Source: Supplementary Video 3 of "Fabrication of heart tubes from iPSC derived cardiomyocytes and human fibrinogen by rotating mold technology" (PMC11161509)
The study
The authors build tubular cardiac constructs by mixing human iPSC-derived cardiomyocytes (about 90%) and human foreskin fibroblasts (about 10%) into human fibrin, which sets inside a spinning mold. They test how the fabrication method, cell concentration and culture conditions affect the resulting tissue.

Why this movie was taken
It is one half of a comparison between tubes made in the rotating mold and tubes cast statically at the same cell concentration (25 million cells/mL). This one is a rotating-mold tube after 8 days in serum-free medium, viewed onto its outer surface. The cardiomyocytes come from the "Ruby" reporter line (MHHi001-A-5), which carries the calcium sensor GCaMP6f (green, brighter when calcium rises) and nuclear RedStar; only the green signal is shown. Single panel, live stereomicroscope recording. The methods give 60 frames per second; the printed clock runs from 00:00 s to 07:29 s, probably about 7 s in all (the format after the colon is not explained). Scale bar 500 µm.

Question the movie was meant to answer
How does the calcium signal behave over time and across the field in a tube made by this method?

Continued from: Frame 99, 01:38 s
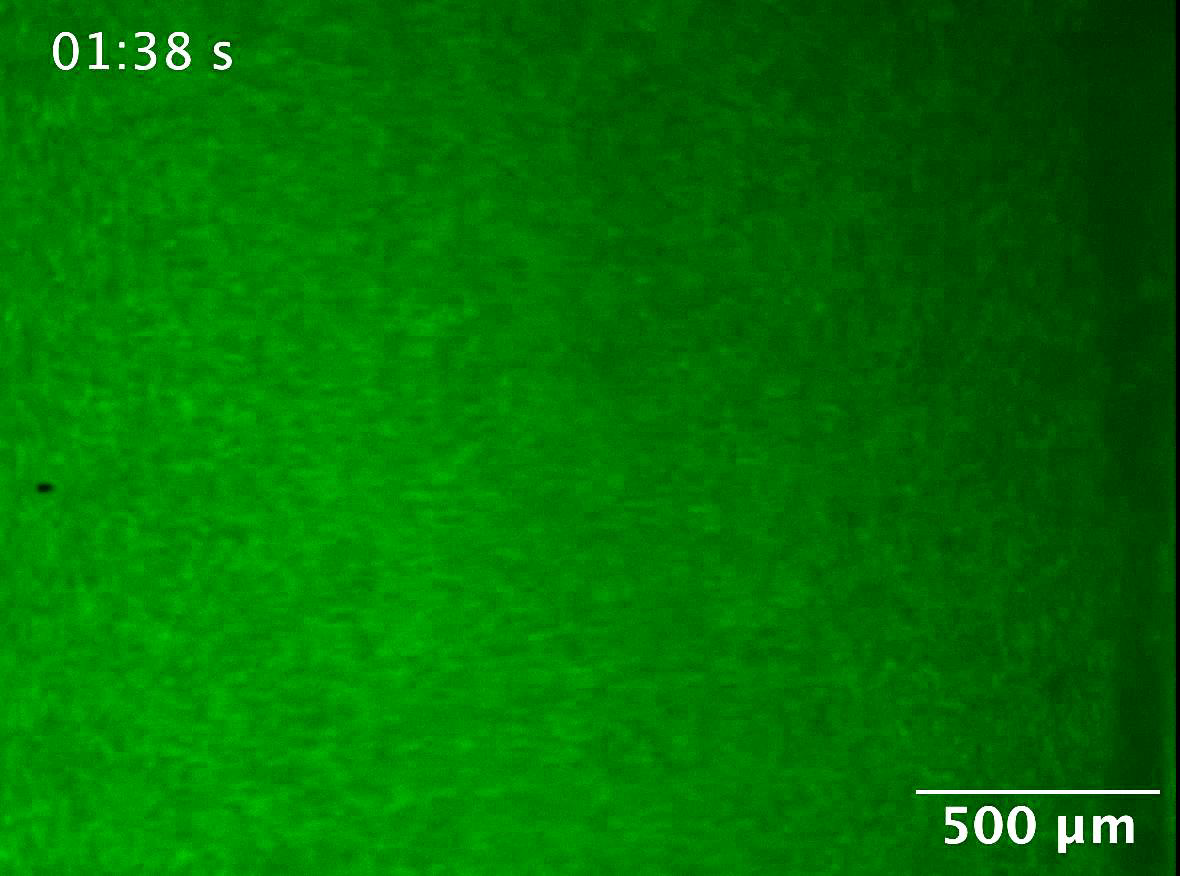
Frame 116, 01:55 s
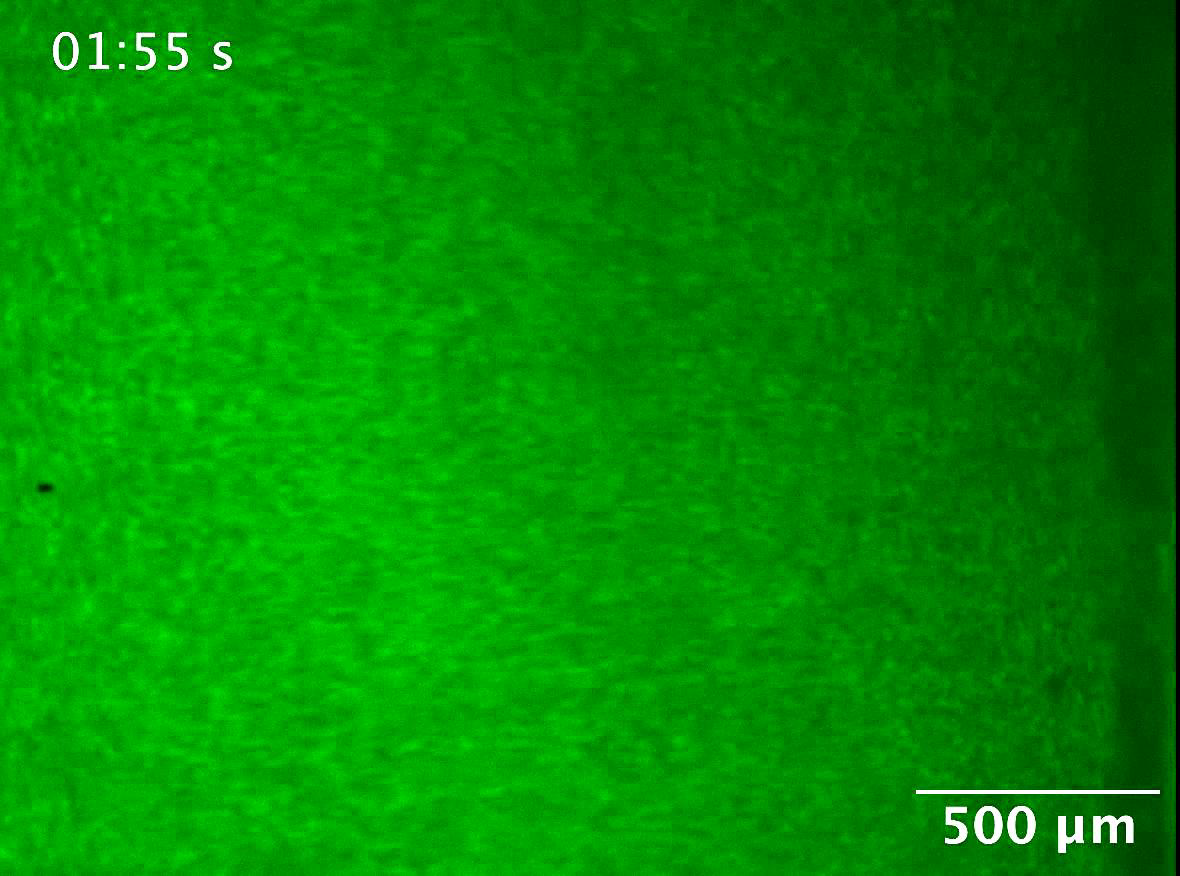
The cardiomyocytes fire a third calcium transient, so a new action potential has probably just triggered calcium entry and release across the wall. GCaMP6f signal is still low at 01:41, rises at 01:47 and reaches the top at 01:55. The rise predicted near 01:40 is borne out, and three beats now support a sustained, probably spontaneous rhythm.

The top follows the one at 01:01 by about 0.9 s, against about 0.8 s for the first interval. That difference lies within the coarse image refresh, so it is not evidence of slowing; roughly 65–75 beats per minute fits both.

All three rises reach the top in two steps, because successive camera images sample one upstroke rather than two releases. At the first step the leading end is nearly at its top and the far end only about 60% of the way, and by 01:55 all regions are level. The same order in three beats favours excitation that repeatedly enters at the leading end and spreads through coupled cells. No patch stays silent, and the streaked texture shows no clear shortening.

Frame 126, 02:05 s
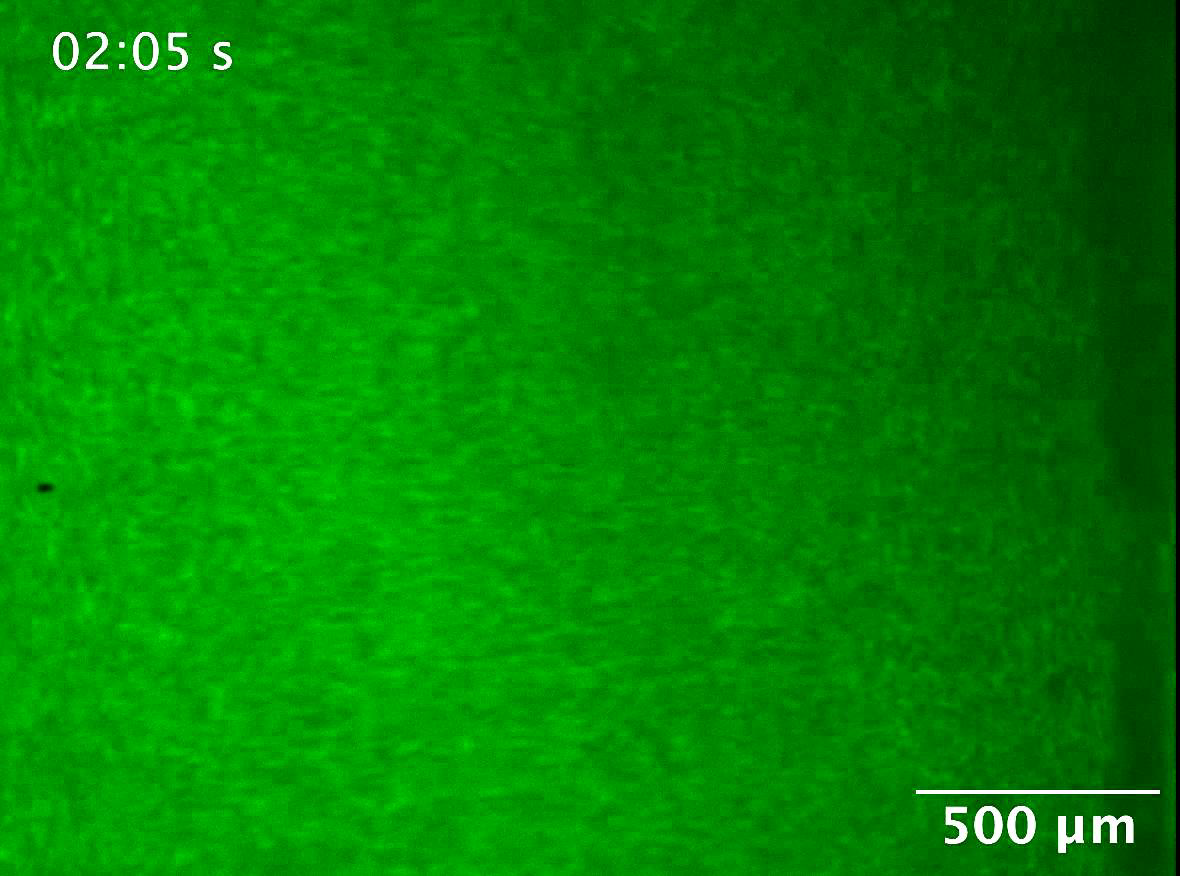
The cardiomyocytes have passed the peak of their third transient and begun to clear calcium, so removal by SERCA and the sodium-calcium exchanger now probably exceeds entry and release as the membrane repolarizes. GCaMP6f signal is unchanged from 01:55 to 02:00 and clearly lower by 02:05, within about 0.17 s of the top. The first beat began to fall at the same delay, and the second did so clearly within 0.28 s. Given the coarse image refresh, these agree, and they suggest that each beat repeats much the same calcium cycle.

The fall involves the bright wall and the dimmer zone toward its border, with no patch left bright. The leading end is about a tenth of the beat's amplitude further down than the far end, so recovery again follows the order of activation, as it should when coupled cells repeat similar action potentials in sequence. The streaked texture keeps its position, so relaxation, like contraction, remains too small to see here.

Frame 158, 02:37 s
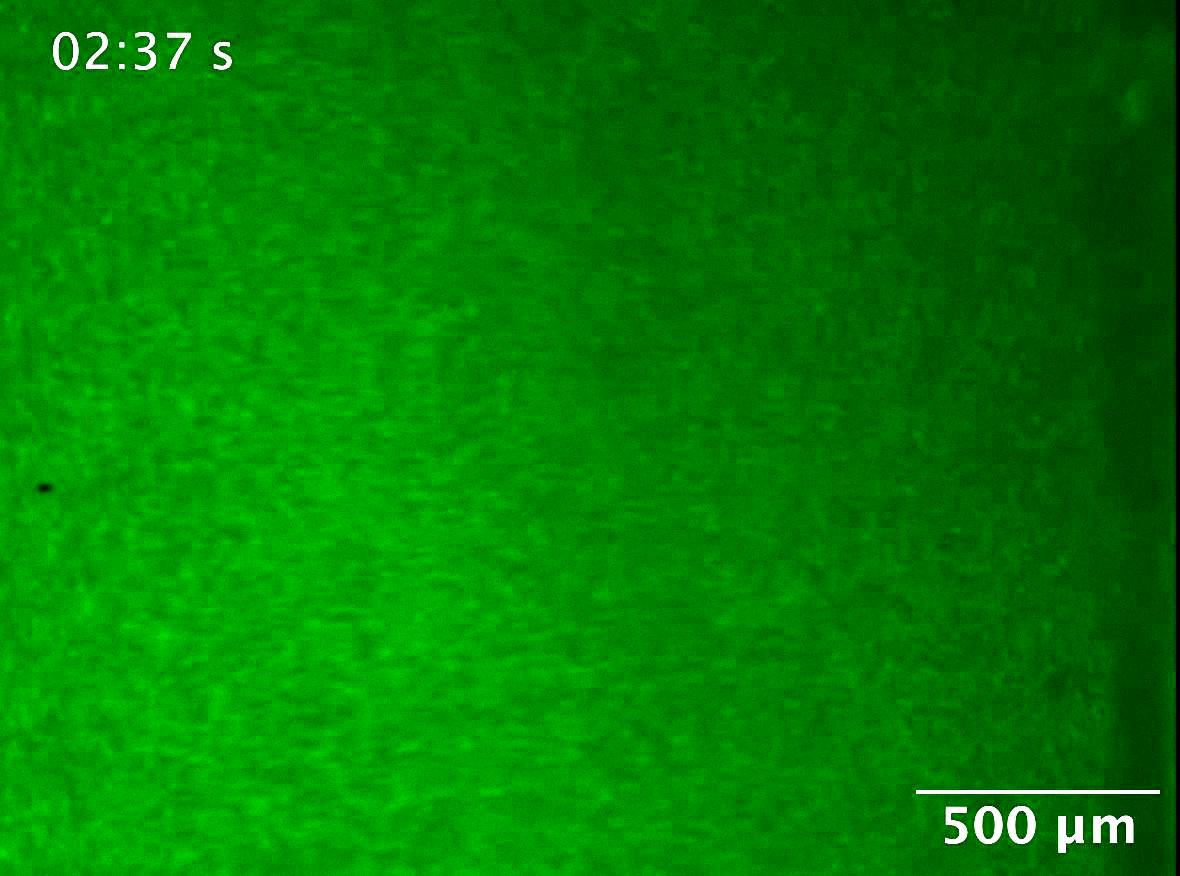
The cardiomyocytes finish clearing the calcium of their third beat and then begin a fourth transient, probably triggered by another spontaneous action potential. GCaMP6f signal falls again by 02:16 and 02:26, stays low at 02:32 and has risen from 02:33. Counting from the first rise by 00:05, three cycles have averaged about 0.8–0.9 s, roughly 70 beats per minute, so the pacemaking looks steady at this resolution.

This rise catches the wall partly activated. At the leading end the bright wall has made about three quarters of its rise and the border zone about half, while the far end has made only about 30%. The same order appeared at 00:05, 00:52 and 01:47, so excitation probably enters this field repeatedly from that end and travels along the tube border. A line-by-line camera exposure cannot be the whole cause, because it would not delay border-zone cells relative to the bright wall at the same end. The fraction activated differs between beats mainly because each image catches the upstroke at a different moment.

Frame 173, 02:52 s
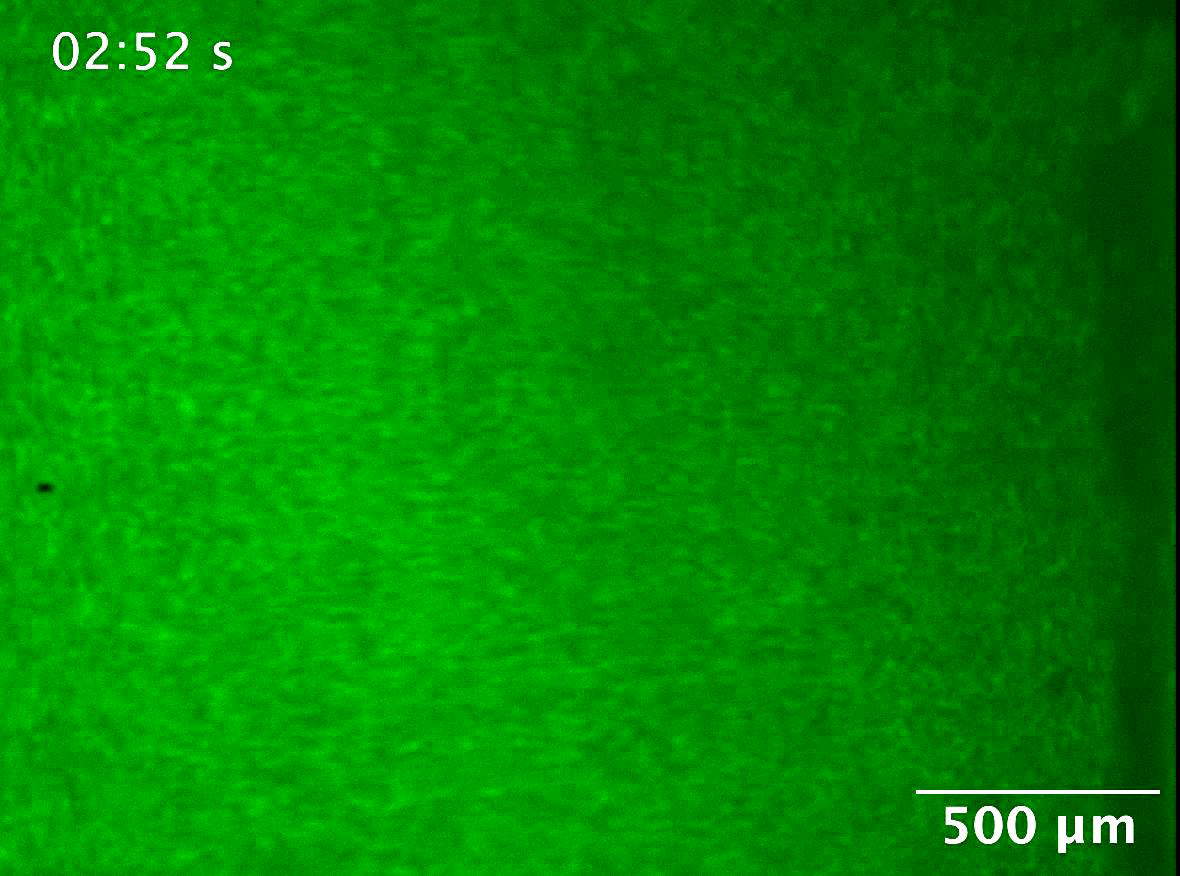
The lagging cardiomyocytes join the fourth transient, so one excitation has recruited the whole visible wall, and the cells then begin to clear calcium. GCaMP6f signal keeps its uneven pattern to 02:40, and at 02:42 the far end and the border zone reach the same relative height as the leading end. Signal falls at 02:52, within about 0.17 s of the top, much like earlier beats, and again first at the leading end. That top follows the one at 01:55 by about 0.8 s, so the rhythm holds.

Over the four beats so far, the far end trails the leading end by about 80 ms in the bright wall and about 40 ms near the border, across roughly 1.2 mm. Read as conduction through gap junctions, that is an apparent 1.5–3 cm/s, slower than the 9–21 cm/s reported in other iPSC-derived cardiac tissues (PMC7844414, PMC8086556). Immature or loosely coupled cells and fibroblasts could slow it, but line-by-line exposure may add to the lag, so the true speed could be higher. No silent patch remains, and the streaked texture shows no clear shortening.

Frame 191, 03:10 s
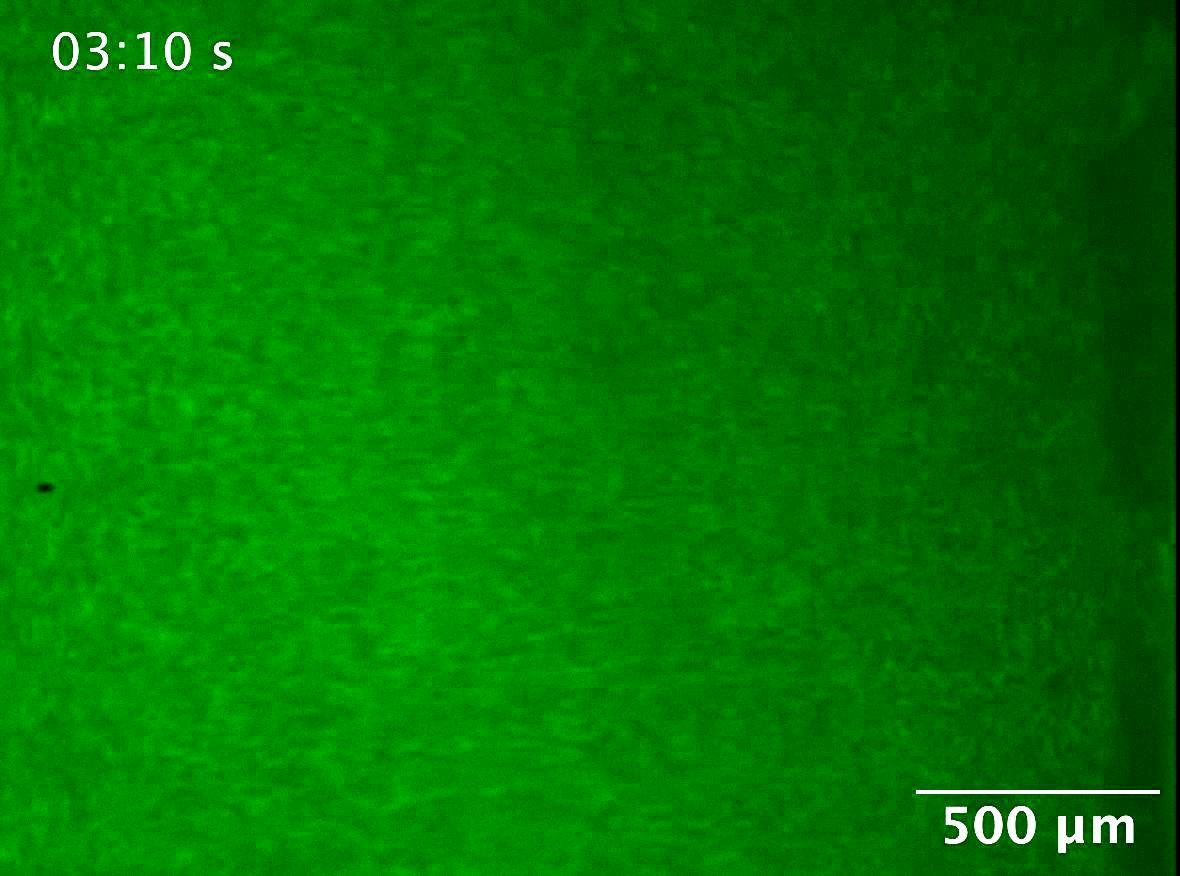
The cardiomyocytes carry the fourth transient down toward diastole, as SERCA and the sodium-calcium exchanger remove calcium faster than it enters the cytosol. GCaMP6f signal is lower at 03:01 than at 02:52 and lower again at 03:10, about 0.47 s after the top at 02:42. The first two beats reached their low steps after nearly the same delay, so calcium removal looks similar from beat to beat within the coarse image refresh.

The bright wall and the dim border zone both lose signal, but in order: at 03:10 the leading end keeps less than a tenth of its gain and the far end about a quarter. The uneven pattern of the rise thus returns in the decay, which supports a front that activates the wall from one end. At the extreme border, a thin sliver fails to dim with the wall beside it. It and a bright spot further along the border vary over seconds rather than with each beat, so loose material or a slow shift of the edge is more likely than separate firing or contraction. The streaked texture elsewhere stays in place. If the rhythm holds, the next rise should begin near 03:28.

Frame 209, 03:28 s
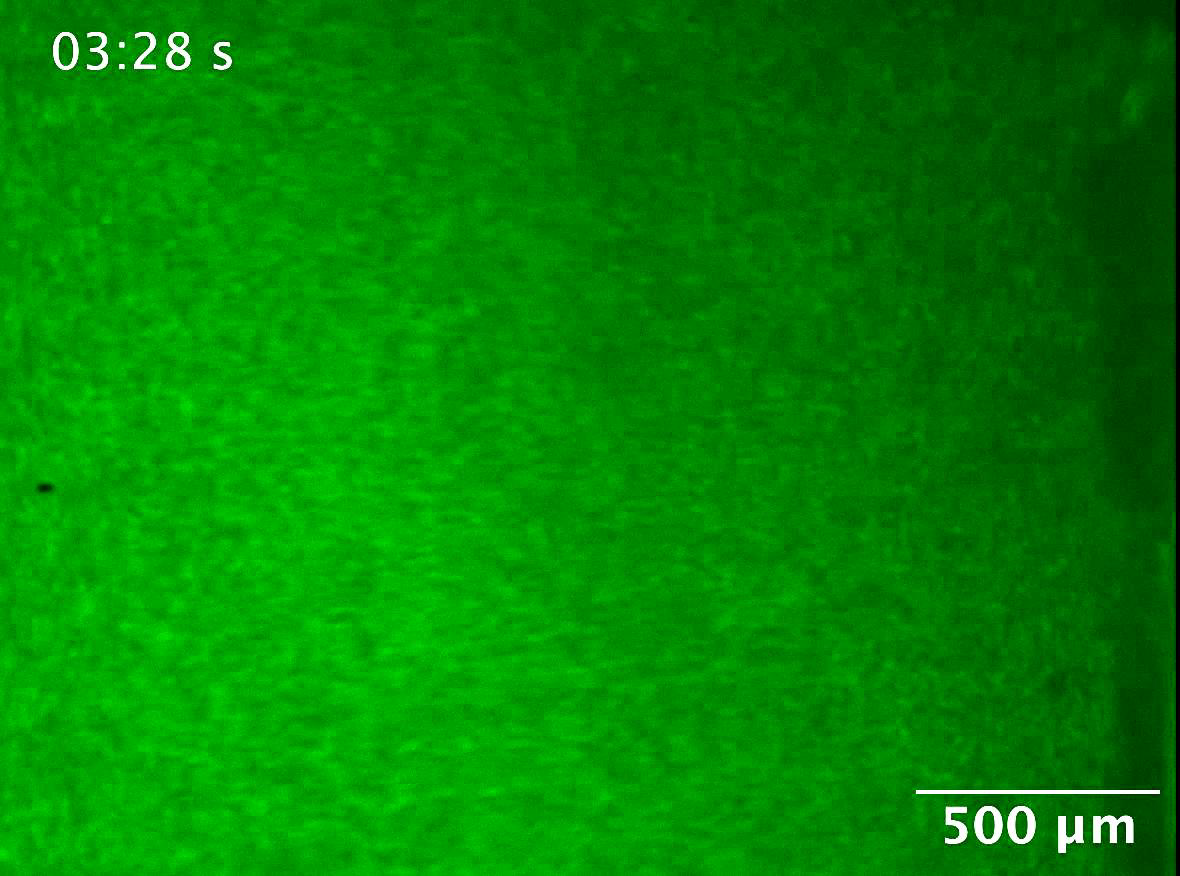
The cardiomyocytes end diastole and begin a fifth transient, probably because pacemaker depolarization has again reached threshold and triggered calcium entry and release. GCaMP6f signal drops slightly at 03:19 over most of the wall, yet at the leading end it is already higher than at 03:10, so the new transient appears to start there while the rest is still resting. The whole wall has joined by 03:28, matching the predicted time. Four cycles between first clear rises now average about 0.85 s, roughly 70 beats per minute.

At 03:28 the leading end is about 90% of the way up and the far end about two thirds, the order seen in every beat so far. That consistency favours a fixed entry site at or beyond this end. Relative to its own baseline, the dim border zone rises as much as the bright wall; its smaller absolute gain reflects less collected signal, not weaker calcium release. The streaked texture still shows no clear shortening.

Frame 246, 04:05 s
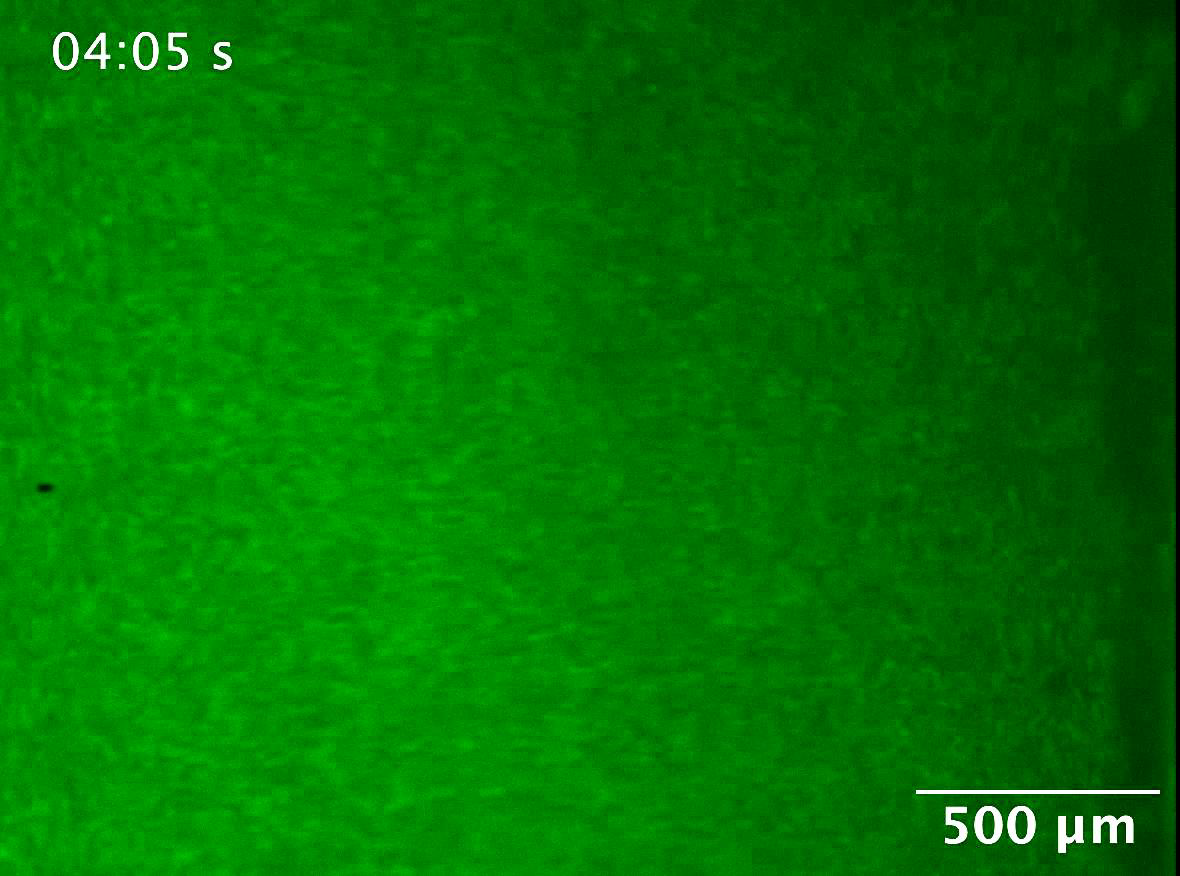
The cardiomyocytes complete their fifth transient and then clear nearly all of its calcium, probably because repolarization ends L-type calcium entry and SERCA and the sodium-calcium exchanger overtake the waning release. GCaMP6f signal is flat to 03:34, slightly higher from 03:38, still high at 03:46, and then falls at 03:47, 03:56 and 04:05. The decline is visible within about 0.2 s of the top, and by 04:05, about 0.45 s after it, signal is almost back to its resting level. Both delays resemble earlier beats, so calcium handling shows no obvious beat-to-beat alternation or failed beat, within the coarse image refresh.

The gain at 03:38 belongs mostly to the far end, which catches up while the leading end barely changes, and the leading end is then ahead in the fall. Late activation and late recovery in the same cells fit one front crossing electrically coupled tissue. No patch stays bright, and the streaked texture keeps its position, so relaxation remains mechanically invisible. If the rhythm holds, the next rise should begin near 04:19.

